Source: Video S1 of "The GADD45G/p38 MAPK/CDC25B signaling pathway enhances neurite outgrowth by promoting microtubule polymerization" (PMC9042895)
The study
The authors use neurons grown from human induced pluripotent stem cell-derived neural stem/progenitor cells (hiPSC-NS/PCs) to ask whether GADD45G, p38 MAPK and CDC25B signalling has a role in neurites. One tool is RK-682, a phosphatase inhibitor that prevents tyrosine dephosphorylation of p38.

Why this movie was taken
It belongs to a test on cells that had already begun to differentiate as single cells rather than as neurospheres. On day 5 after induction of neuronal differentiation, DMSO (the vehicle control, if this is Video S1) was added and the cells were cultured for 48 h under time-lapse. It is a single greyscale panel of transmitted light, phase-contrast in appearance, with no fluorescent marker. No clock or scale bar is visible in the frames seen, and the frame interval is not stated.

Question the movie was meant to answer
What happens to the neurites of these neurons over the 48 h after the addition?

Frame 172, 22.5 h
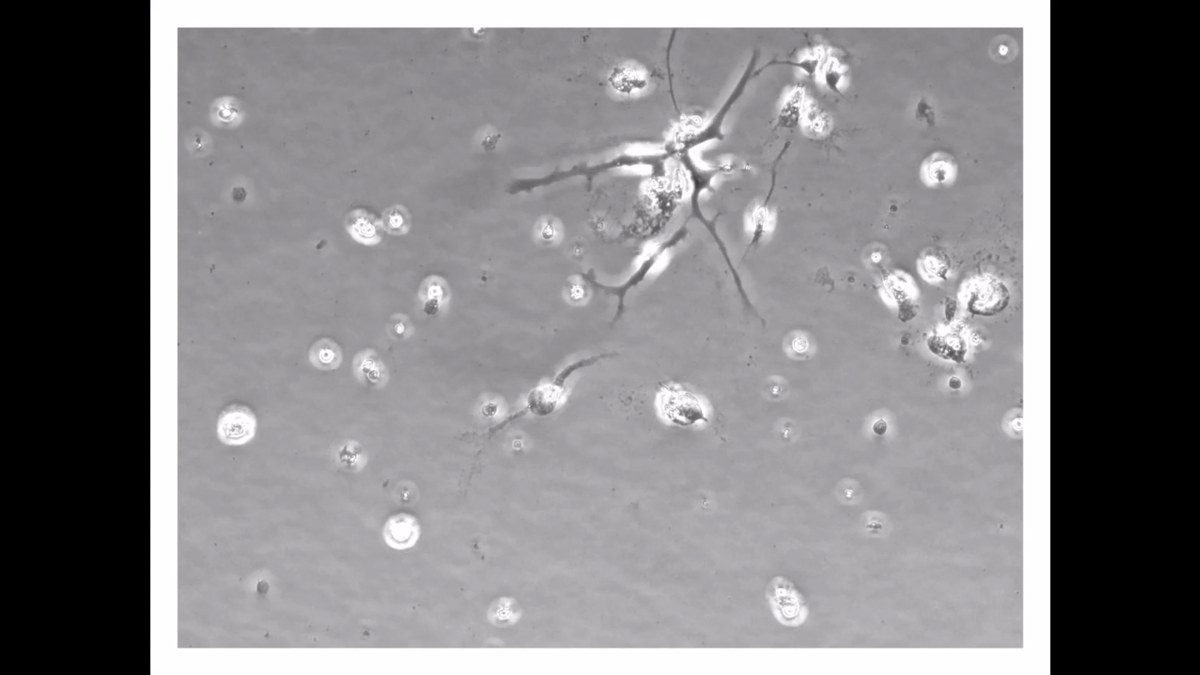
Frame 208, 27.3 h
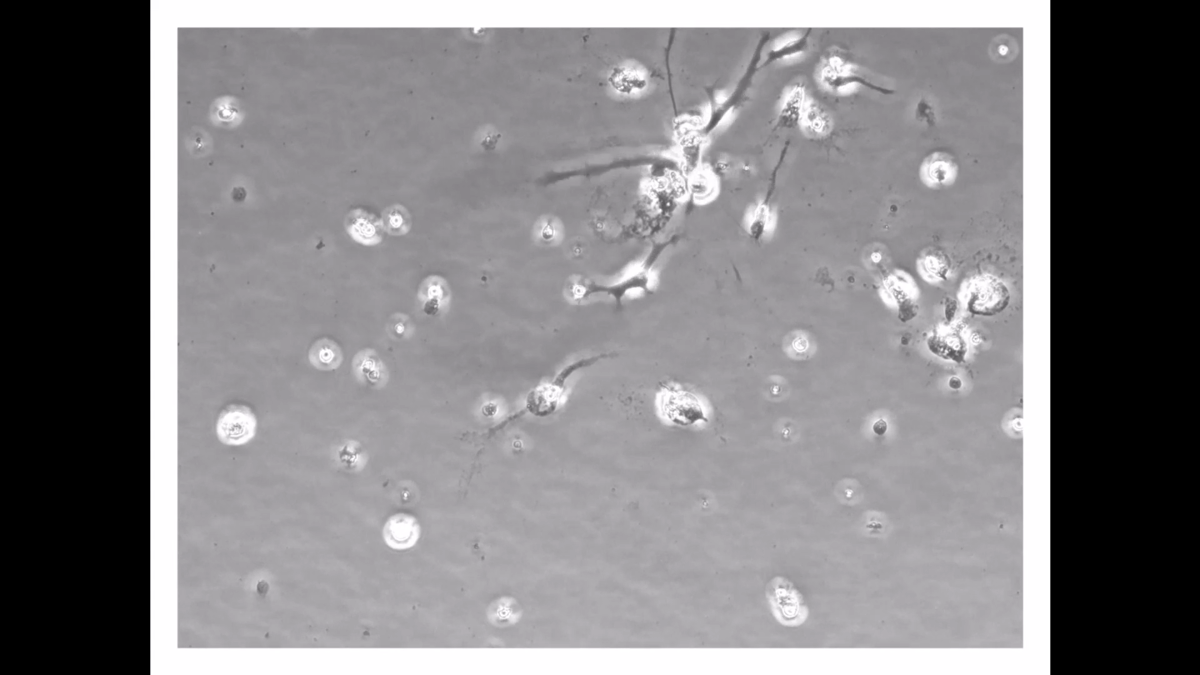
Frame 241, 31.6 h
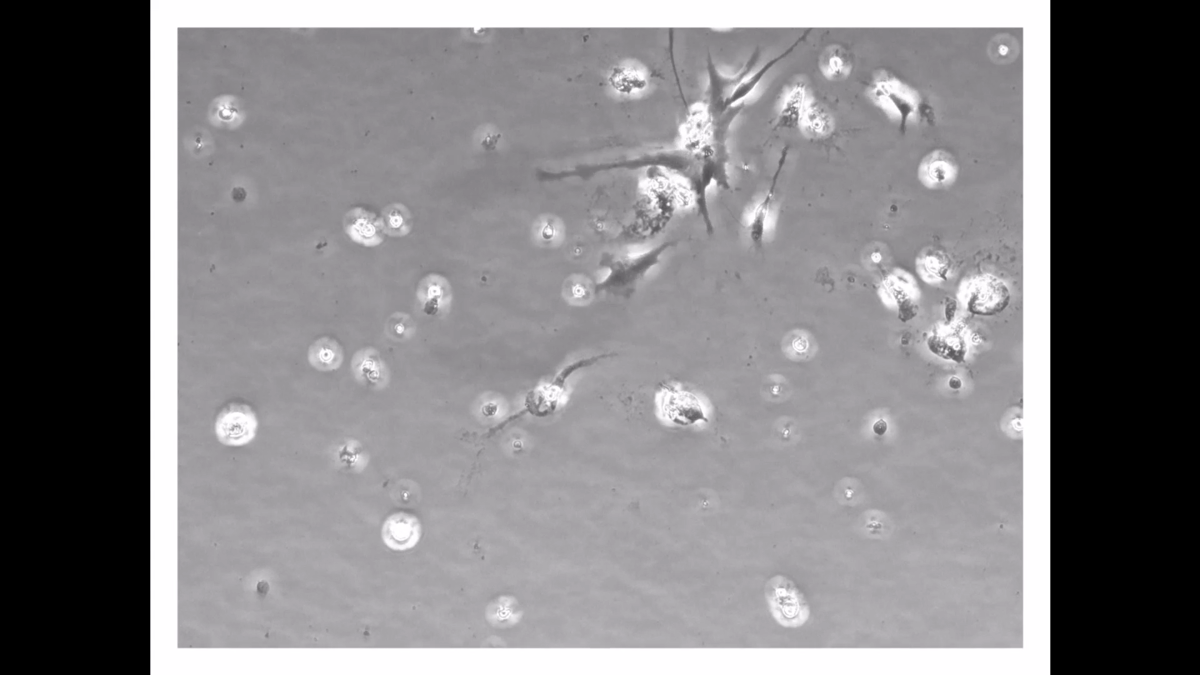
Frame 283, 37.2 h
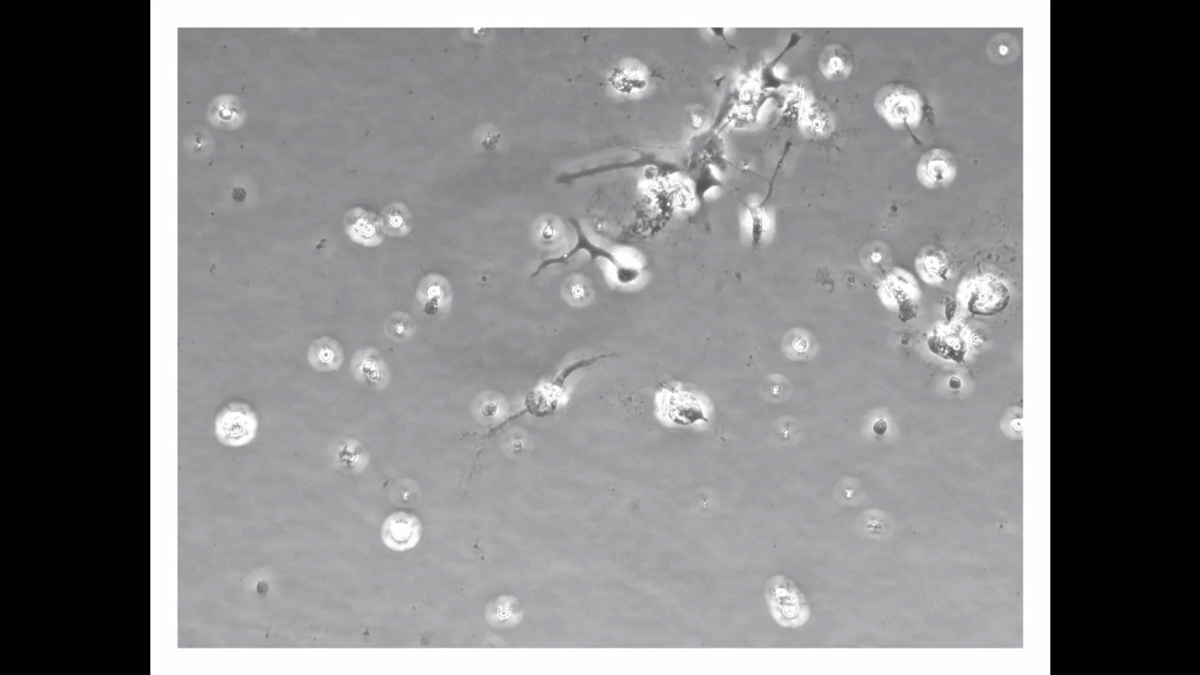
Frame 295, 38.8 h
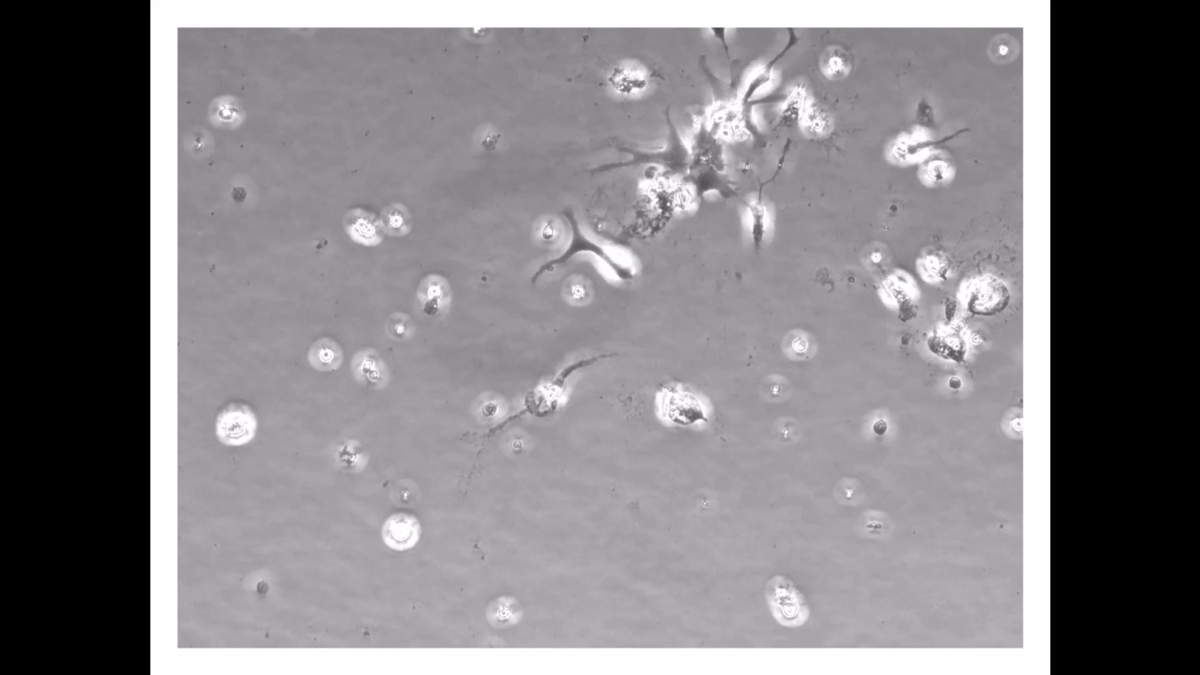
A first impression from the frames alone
The same stretch of one neurite is repeatedly pulled sideways, then straightens, while its soma stays put. Seen: the trailing process bends toward the group at about 20.2-20.4 h, at 23.2 h, at 37-39.7 h and at 42-44 h, and looks straight between episodes (for example at 28.7-31.6, 41.1 and 45-46 h). By eye, the bend lies at nearly the same mid-shaft place each time, opposite the group's beaded side process or later lower fan. The soma shows no matching step. Established: neurites carry tension and respond elastically or viscoelastically. Inference: a group cell repeatedly attaches at a favoured adhesive spot, pulls and lets go, so the neurite acts as an unplanned force gauge. The pull may also help hold the soma in place. Earlier notes describe single episodes, but not their recurrence at one site.

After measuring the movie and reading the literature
A neighbour's strand repeatedly bends a nerve fibre
In a dish of young human nerve cells, one nerve fibre bows sideways and straightens again several times, mostly when a thin strand meets it on the side facing a neighbouring cell group; the contact point moves along the fibre, and such side pulls between nerve fibres are already described.

What could not be tested comes first: the tension, the recoil time and the owner of the strand cannot be read from this label-free movie, and the tests of a fixed site and of a one-way direction came out against the finding.

One neuron in this control field has stopped moving and trails a thin process back to a granular pair of cells. I traced that process in 73 independent images, registered to debris. In a straight spell its bow is 0.86 +/- 0.45 px. It passes three standard deviations in 19 of 73 images: six clear runs, at frames 156, 162-180, 198-204, 258, 264 and 306, and five marginal single images. The bends are about 2 to 10 micrometres on the Figure 5A scale bar. Bowing away from the group by the same amount occurs in 11 of 73 images; several of these have a kink toward the group lower down, but not all.

A likely cause can be seen. A fine strand meets the shaft in a Y. Outside the soma halo it is found in 16 of 19 bent and 17 of 54 straight images. A shift test that keeps the time order gives the smallest possible p, 0.014, at three cut-offs, but the link fades when halo rows are included. Contact alone is thus not enough, and the pull itself is inferred.

'The same stretch' is loose: apices span 20 px, and the strand level moves both toward and away from the soma. Adhesion balanced against tension would do this without a favoured spot. The soma shows no overall coupled movement, yet shifts 4-5 px along the shaft in three bends. It also stays put in the long straight spell, so nothing suggests the pull holds it. Most bends are single images, so recoil is unresolved and the fibre cannot serve as a force gauge.

In the drug movie a neurite is likewise bent by a descending process, by 10-28 px around frames 288-300 and 339-351, and lies straight between. That is one neurite in one of one movie, not a drug effect.

The source text and Figure 5 report neurite extension only. Smit and colleagues described zippering axons and thin protrusions that attach to nearby axons and pull. This is a further example in human neurons.

One caution matters more than the bending: the control '48 hr' panel matches about frame 147, the RK-682 '48 hr' close-up the last frame. This by-eye match leaves the hour labels open.

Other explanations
1) Drift, focus or tracking noise: about 0.03 for the six clear runs (drift <=0.1 px; Y visible); about 0.5 for the five marginal runs.
2) Shaft slackens because the soma moves: about 0.15; no overall correlation, yet the soma centroid shifts along the shaft at 156, 258 and 321. Cause and effect cannot be told apart.
3) Passive adhesion and zippering without active pulling, a moving Y set by tension balance: about 0.35 as a main contributor; two-way movement of the strand level fits it. Overlaps with the main explanation.
4) The stalled neuron's own filopodia anchor to the speck or debris: about 0.35 for some episodes; needs a membrane label, cannot be run.
5) The pull helps hold the soma: no support; the soma also stays put through the straight window 219-252.

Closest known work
PMC5478281 (opened, passages read; Smit et al., eLife 2017): mouse olfactory axons zipper and unzip through shaft adhesion against tension, with mobile Y vertices; Fig 4G legend: thin lateral protrusions 'can attach to nearby axons and pull on them'. Same: side process, lateral pull, Y vertex that moves. Left as new: one human iPSC-derived neurite (and one more in mmc4) bent repeatedly at nearby positions; no new mechanism. Abstract openings only, not opened: PMC4699001 (axon zippering model), PMC8843091 (zippering in C. elegans), PMC4624864 (traction and tension in growing axons).

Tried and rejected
First strand tests with soma-halo rows found no association (rho -0.14; 14/19 vs 37/54); removing those rows was a post-hoc choice, now shown over five cut-offs. My earlier statement that the bow is always toward the group is withdrawn: 11/73 images bow the other way by >2.2 px. My earlier 'junction slides toward the soma' is narrowed: it moves both ways. My earlier count of 7/11 runs below 2 px at the next image was wrong; it is 10/11, with 5/11 at baseline. Long-chord bends at 342-348 are halo-contaminated. Soma centroids at frames 195 and 273 are outliers and appear to be segmentation failures. The first reader's 37-39.7 h bends are visible near the soma by eye but below threshold in the traced span; those at 42-44 h are only 2.4-2.6 px.

